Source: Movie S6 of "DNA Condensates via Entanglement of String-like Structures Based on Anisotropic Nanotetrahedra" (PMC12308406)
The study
The authors build condensates from tetrahedron-shaped DNA nanostructures (Tetra-motifs) joined by DNA linkers, and compare their physical properties under different linker and ligation conditions. No cells are involved.

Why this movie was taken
Diluted condensate is placed on an open microchannel and carried by spontaneous capillary flow, typically about 5 mm/s, past traps designed for 10 µm particles. S4 to S6 cover three preparations: long-sticky-end linkers without ligation, the same with ligation, and ligated with short-sticky-end linkers added (cross-linked). By file order this is the cross-linked one, but this is unsure. Grey-scale, single-panel fluorescence under 473 nm excitation on a spinning-disk confocal; bright signal should be labelled DNA (FAM is the label described elsewhere in the paper). The frame interval is not given. The white bar is probably 50 µm, as in the matching figure.

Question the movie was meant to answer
How does a condensate particle behave, in shape and movement, when flow carries it to the narrow section of a trap?

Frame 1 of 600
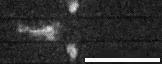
The filmed system is a cell-free DNA material: tetrahedral Tetra-motifs act as nodes, and DNA linkers pair with them to build a dense, hydrated network. How long those junctions last sets its mechanics. In related tetravalent DNA gels, the network responds elastically for about as long as its sticky-end bonds last and flows on longer times (PMC6295875). Ligation keeps strands connected, so strain should be stored until the network yields or tears, and added cross-links should stiffen it further; this is probably the cross-linked preparation, but that is uncertain. The trap tests these properties: capillary flow drags a particle against a narrowing, and it must block, deform, squeeze through or break.

At the start, labelled DNA already sits in the central lane, between dark lines that are probably channel walls. The DNA forms an irregular body nearly 30 µm long, if the bar is 50 µm, with a broad end about 10 µm across joined to a thinner strand. A relaxed liquid droplet would round up, so this shape suggests a gel-like or slowly relaxing network, though several stuck pieces could look similar. Irregularity alone does not point to ligation, because sticky-end-only DNA condensates also become gels below a certain temperature (PMC10044877). Two compact DNA masses, tapering the same way, sit in openings through the walls on either side of the lane, probably two traps in series that are already occupied. One frame cannot show whether anything is moving.

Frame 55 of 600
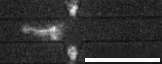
The drive through the chip first slackens, then surges, and all three DNA bodies respond together. The central network drifts back less than 1 µm by about frame 40 while both trapped masses ease slightly out of their narrow ends. From about frame 43 it accelerates forward, covering about 3.5 µm between frames 46 and 55 toward the opening between the masses. Its thin strand and broad end advance together and keep their irregular outline, so the labelled network moves as one connected piece rather than flowing like a droplet.

Over the same late frames, the upper mass pushes about 3 µm toward the central lane and the lower one about 2 µm deeper, its two ends moving equally, so it slides without visible shortening. Wall friction on the central body could not move the other two; a shared rise in flow or pressure is the simplest cause, with friction possibly modifying the response.

The wall lines bend inward around the lower mass, outlining a funnel. Both funnels narrow in the same direction, so the masses are pressed by cross-flow running from the lane above, through the central lane, into the lane below.

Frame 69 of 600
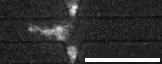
The surge peaks and fades within this interval. The central DNA network travels another 4 µm along its lane until its broad end reaches the mouth of the lower trap. Most of this comes before about frame 64, and the body has nearly stopped by 69. The earlier lurch was therefore the start of a longer advance. The trailing tip and broad end cover similar distances and the strand stays attached, so the connected network is carried along without clear stretching.

Both trapped masses reach their deepest seat at about frame 60, then ease back by a few tenths of a µm (lower) to nearly 1 µm (upper) as the central body slows. This matched rise and fall strengthens the case for a shared pulse of flow or pressure. The masses retreat without being pulled by anything visible, so either the squeezed network recoils elastically or the cross-flow briefly reverses.

Free capillary flow at 5 mm/s would cover this distance in about a millisecond, so unless the frame rate is extremely high, the DNA lags far behind. Wall friction could hold it back, or the trapped masses may be throttling the local flow. The central body has not entered either trap, so its response to squeezing remains untested.

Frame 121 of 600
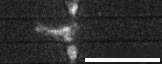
The DNA network pauses, then moves off again as the drive returns. It slips back slightly by about frame 78, creeps forward to a net gain of about 1 µm by 104, then travels roughly 3 µm along the lane by 121. Both trapped masses trace the same course: the upper one withdraws about 1 µm by frame 78, stays loose until about 100, then pushes back in by nearly 1 µm, and the lower one does the same over a smaller distance. Pulsing flow therefore explains this stall and release better than intermittent wall contact alone.

The trailing tip and broad end travel nearly equal distances and the outline is preserved, so the junctions transmit load through the whole body without clear stretching or splaying.

The lobe now lies over the mouth of the lower trap. As it loses the wall beneath it, the body tips by about 2° and the lobe begins to sag toward the opening, from about 1 µm inside the line of the wall to about half that by frame 121. Cross-flow drawn past the seated mass could be pulling it in. The lobe stays separate from that mass, so squeezing is still untested.

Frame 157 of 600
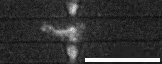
The DNA network now slides fairly steadily, about 4 µm along its lane, slowing at first and then holding an even pace with no stall or jump. Both trapped masses hold their positions to within about 0.2 µm over the same frames. Steady travel and steady seating together suggest a nearly constant drive, which is what a shared flow would predict.

The lobe sinks further into the lower trap's mouth as it passes over it. By frame 157 its edge lies level with the line of the wall or slightly beyond it, where earlier it kept about 1 µm inside. The trailing strand tilts the opposite way by a degree or two, so the body is tipping as one stiff piece rather than bending or stretching toward the trap. This is a shallow, partial entry, probably drawn by cross-flow leaking past the seated mass.

A gap of about 2.5 µm still separates the lobe from that mass. The trap is already filled and the lobe is carried on along the lane, so squeezing of the central body remains untested.

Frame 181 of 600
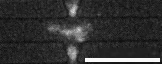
The DNA network is being carried past the traps after a shallow dip into one of them. Its lobe reaches its deepest point around frames 165–177, about half a µm beyond the line of the wall and inside the lower trap's mouth. It then meets the downstream lip of the opening and starts to ride up and out. The seated mass leaves it little room, and flow along the lane evidently outweighs whatever draws it inward.

The body advances a little over 4 µm, slowly at first and fastest in the final frames. Its trailing tip, dense arm, lobe and wisp keep pace, so the junctions hold it together without clear stretching, even while the lobe is caught between lane flow and trap.

As the advance quickens from about frame 170, the upper trapped mass pushes about 1 µm deeper toward the central lane and the lower one about 0.6 µm, both its ends moving equally. All three bodies therefore respond together again, which favours rising flow or pressure over release of the lobe alone.

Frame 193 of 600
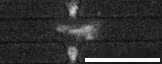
The surge reaches its height. The DNA network advances nearly 6 µm in twelve frames, more than twice its previous speed, at the fastest pace so far. Its lobe climbs out of the lower trap's mouth over the downstream lip, moving more than 1 µm back toward the lane centre, and the whole body rotates several degrees as it does so. Beyond the lip the lobe rides about 1 µm from the wall, much as it did before the trap, so it has left the opening rather than broken free of the wall.

Both trapped masses reach their deepest seats at about frames 188–193, each advancing another 0.2–0.3 µm. The network's fastest travel therefore coincides with the strongest push on the plugs, as a shared rise in flow would produce. Leaving the lip may have added to the speed, since it removes an obstacle, but it cannot explain why the plugs seat harder at the same time.

Tail and lobe cover nearly equal distances and the outline survives the rotation, so the junctions transmit load without clear stretching. The lobe is past the traps and only the strand spans the gap between them, so trapping here looks unlikely.

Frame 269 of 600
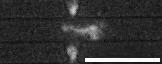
Flow or pressure in the chip ebbs and then surges, moving all three DNA bodies together. The central network advances about 1.5 µm, drifts back by nearly as much until about frame 244, then lurches almost 3.5 µm forward by the end. During the ebb, the upper mass withdraws about 3.5 µm from its narrow tip and the lower mass about 2.5 µm. Both push back in as the central body begins moving forward again. Wall friction alone cannot produce backward motion or this coupling.

The two ends of the lower mass retreat and return by equal amounts, so it shuttles as one piece with no visible lengthening or shortening. Both masses keep backing out slowly long after the central body has almost stopped. Slow elastic recoil of squeezed networks could do this, but so could a weak, sustained backflow.

The central body also swings: its tail moves about 1.5 µm toward the upper trap during the ebb and most of the way back in the surge. The dense arm moves in proportion and the lobe hardly at all, so the body turns by about 4° as a stiff unit. Neither trapped mass passes through or breaks, and the central network keeps its length and outline through the reversal.

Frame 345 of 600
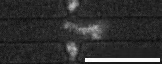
The local flow surges, ebbs for longer than before, and is just turning back by the end. The central DNA network finishes its lurch, moving about 3 µm along the lane by frame 282, pauses until about 288, then drifts back by roughly 2 µm until about 338. Both trapped masses start backing out at about 280, while the central body is still slowing, so all three register one decline in drive and no separate delay from wall contact is needed. By 338 the upper mass has withdrawn about 3.5 µm and the lower about 3 µm, their most retracted positions yet. In the last few frames both begin to push in and the central body creeps forward.

The network's tail swings about 1.5 µm toward the upper trap while its lobe keeps its height. The arm between them moves by an intermediate amount, so this is rotation of a stiff body by 3–4°, with no bend that can be measured. Reversed cross-flow past the tail, now lying between the traps, would turn it this way.

The lower mass retreats as one piece, its two ends together. Backflow is enough to explain the withdrawal; elastic recoil is possible but not required.

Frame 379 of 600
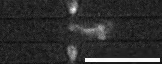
The flow that presses DNA into both traps has turned back on. Both masses first creep in, by about 0.5 µm (upper) and 1 µm (lower), while the central body stays almost still. From about frame 362 the push strengthens and all three move together. Over the whole interval each mass travels a little over 2 µm toward its narrow end, and the central network advances about 3.5 µm, nearly all of it after 365.

The central network's tail swings back toward the lower trap over the same late frames, undoing its earlier swing, while its lobe keeps nearly the same height. The arm moves in proportion, so the body again turns about 3° as a stiff unit. Returning cross-flow is enough to turn it; no elastic recovery is needed, since no bend was stored.

Tail and lobe travel similar distances, so the junctions have held through another reversal without clear stretching. The tail now lies between the traps and is not drawn in, so capture looks still less likely. Neither trapped mass squeezes through: the renewed push reseats them, probably short of the force needed to make them yield.

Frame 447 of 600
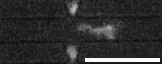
The central DNA network has cleared the traps in one piece, carried about 5.5–6 µm along its lane. It advances slowly and without visible reversal until about frame 436, then covers roughly a third of the distance by 447. Tail, dense arm and lobe travel nearly equally far and the outline is unchanged, so the junctions still hold without clear stretching. Its tail now lies downstream of the gap, so only strong backflow could bring it to a trap.

No ebb appears in this interval. The upper mass holds its position until about frame 425, then pushes about 0.6 µm deeper as the central body speeds up, and the lower one moves no more than about 0.2 µm. The upper mass is therefore following the drive, as in earlier surges, and there is no need to suppose that steady pressure is slowly moulding it to its funnel, whose converging walls show faintly. The lower mass's near stillness suggests it is already firmly seated. Neither passes through.

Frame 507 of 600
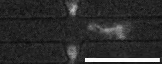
The drive dips once more and recovers, and the DNA network stalls and then accelerates with it, covering about 6.5–7 µm in all. Its tail gains about 1.5 µm by frame 457, stops and slips back by about 0.3 µm between roughly 463 and 476, then makes more than half of the total distance in the last 20 frames. The trapped masses echo this on a smaller scale: the upper one eases out nearly 1 µm by about frame 478 and pushes back in by more than that by 500. The lower one's broad end moves 0.6–1 µm the same way, while its narrow end shifts less. Even well past the traps, the central body therefore still registers the same flow changes as the plugs, and the late speed-up needs no release from the wall.

Tail and lobe travel nearly equally far, and the lobe keeps about 1 µm from the lower wall throughout. The network keeps its overall length, so its junctions still hold. The strand looks thinner behind the arm in a few late frames, but this does not persist when neighbouring frames are averaged, so it is no evidence of local thinning.

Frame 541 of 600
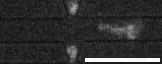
The DNA network slides farther downstream at the height of another surge, then stalls as the drive falls. It covers about 7 µm, nearly all before frame 530 and fastest from about 520 to 530, then almost stops through 541.

Both trapped masses move in step. They are pressed to their deepest seats of this run at about frame 528, then withdraw by 541, the upper by more than 1 µm and the lower by about 1 µm. The stall is therefore tied to a shared fall in flow or pressure. The lobe stays about 1 µm from the lower wall during both run and stall, which gives no sign that catching on the wall is what stops it, although friction can change without a visible gap.

The trailing tip and lobe again travel nearly equally far and the outline is the same, so the junctions hold without clear stretching even through this abrupt stop. Neither mass passes its funnel or breaks.

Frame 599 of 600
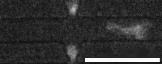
The stalled DNA network starts moving again and gradually picks up speed, advancing about 5 µm downstream, with roughly half of that after frame 580. Both trapped masses push in by about 0.5 µm over the same period, so the restart fits a gentle return of the shared drive. The lobe keeps riding about 1 µm from the lower wall.

Tail and lobe still advance nearly equally. The dense arm and lobe are harder to tell apart by now; the network's signal has fallen by about half since the start, so bleaching or focus is the likely reason, and nothing detaches.

Over the whole movie, the network's junctions survive repeated stalls and reversals. Its irregular body never rounds up, and apart from turning by a few degrees its outline at the end still matches the start, which favours a solid-like or slowly relaxing gel. The trapped masses block their funnels and shuttle back and forth with the drive, without passage or breakage. The central body dips only its lobe into an occupied trap before moving on, so its response to squeezing stays untested, and the preparation cannot be identified from this movie alone.

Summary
Tetra-motifs and DNA linkers form a cell-free, hydrated network whose junctions carry mechanical load. Flow drags this network through a lane, while narrow side funnels, the traps, test whether it blocks, yields or breaks. Two labelled DNA masses already sat in these funnels at frame 1. A third, irregular network, nearly 30 µm long, travelled about 58 µm down the central lane by frame 599, if the bar is 50 µm. Its motion came in pulses, fastest near frames 55, 190, 267, 371 and 524, with stalls or slight backward drift between. Both trapped masses moved with these pulses throughout, pushing in during surges and backing out during lulls, by up to about 3.5 µm. A shared, fluctuating flow or pressure best explains this coupling. While passing the lower trap (about frames 105–190), the network's lobe sagged into the mouth, about half a µm beyond the wall line, then rode out over the downstream lip. The body cleared the traps by 447. It kept its length and outline, turning only a few degrees, so its junctions held without clear stretching.

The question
The movie answers this partly. At the narrow section, condensate tapers with the trap and blocks it, neither squeezing through nor visibly breaking, and it slides in and out as one piece as the drive changes (frames 46–60, 200–280 and 280–379 most clearly). The masses' arrival is not seen, so their undeformed shapes, and how far the trap moulded them, are unknown. The one particle seen travelling dips into an occupied trap and moves on, so it shows transport rather than squeezing. The companion movies, at the same scale and with similar funnels, differ. In the one that is probably unligated, a body nearly 30 µm long narrows, goes right through a trap and sheds material. In the one that is probably ligated, a particle emerges through a neck and dips into the next trap, leaving some material there; the material that then moves downstream stretches and splits in two. Holding without passage or breakage here fits the stiffest preparation, as file order suggests. Driving pressure and particle size were not matched, so this is support rather than proof of cross-linking.

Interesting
1. The travelling network keeps its irregular outline for the whole recording: after a turn of about 3°, the late shape matches the early one as closely as frames only moments apart. Its junctions probably outlast the recording, making it gel-like. Confidence is moderate, because the frame interval is unknown, and sticky-end-only DNA condensates can also be gels when cool enough (PMC10044877). Photobleaching recovery, and timed relaxation of matched ligated and unligated particles, would test this.

2. The occupied trap seems to turn away later condensate: the lobe enters its mouth slightly, then is carried past. In resistance-based cell traps, a captured cell raises the trap's resistance and sends the next one along the main channel (PMC9416254). Confidence is moderate, since this body is also much larger than the mouth. Tracer beads could map flow through empty and occupied traps.

3. The plugs act as built-in pressure gauges. Their positions rise and fall together (correlation about 0.95) and follow the speed of the free network (about 0.7). They keep backing out slowly after the free network has almost stopped, which could be elastic recoil of squeezed gel or weak backflow. The coupling is clear but the cause of the slow retreat is not. Stopping flow with tracer beads present would separate recoil from backflow.

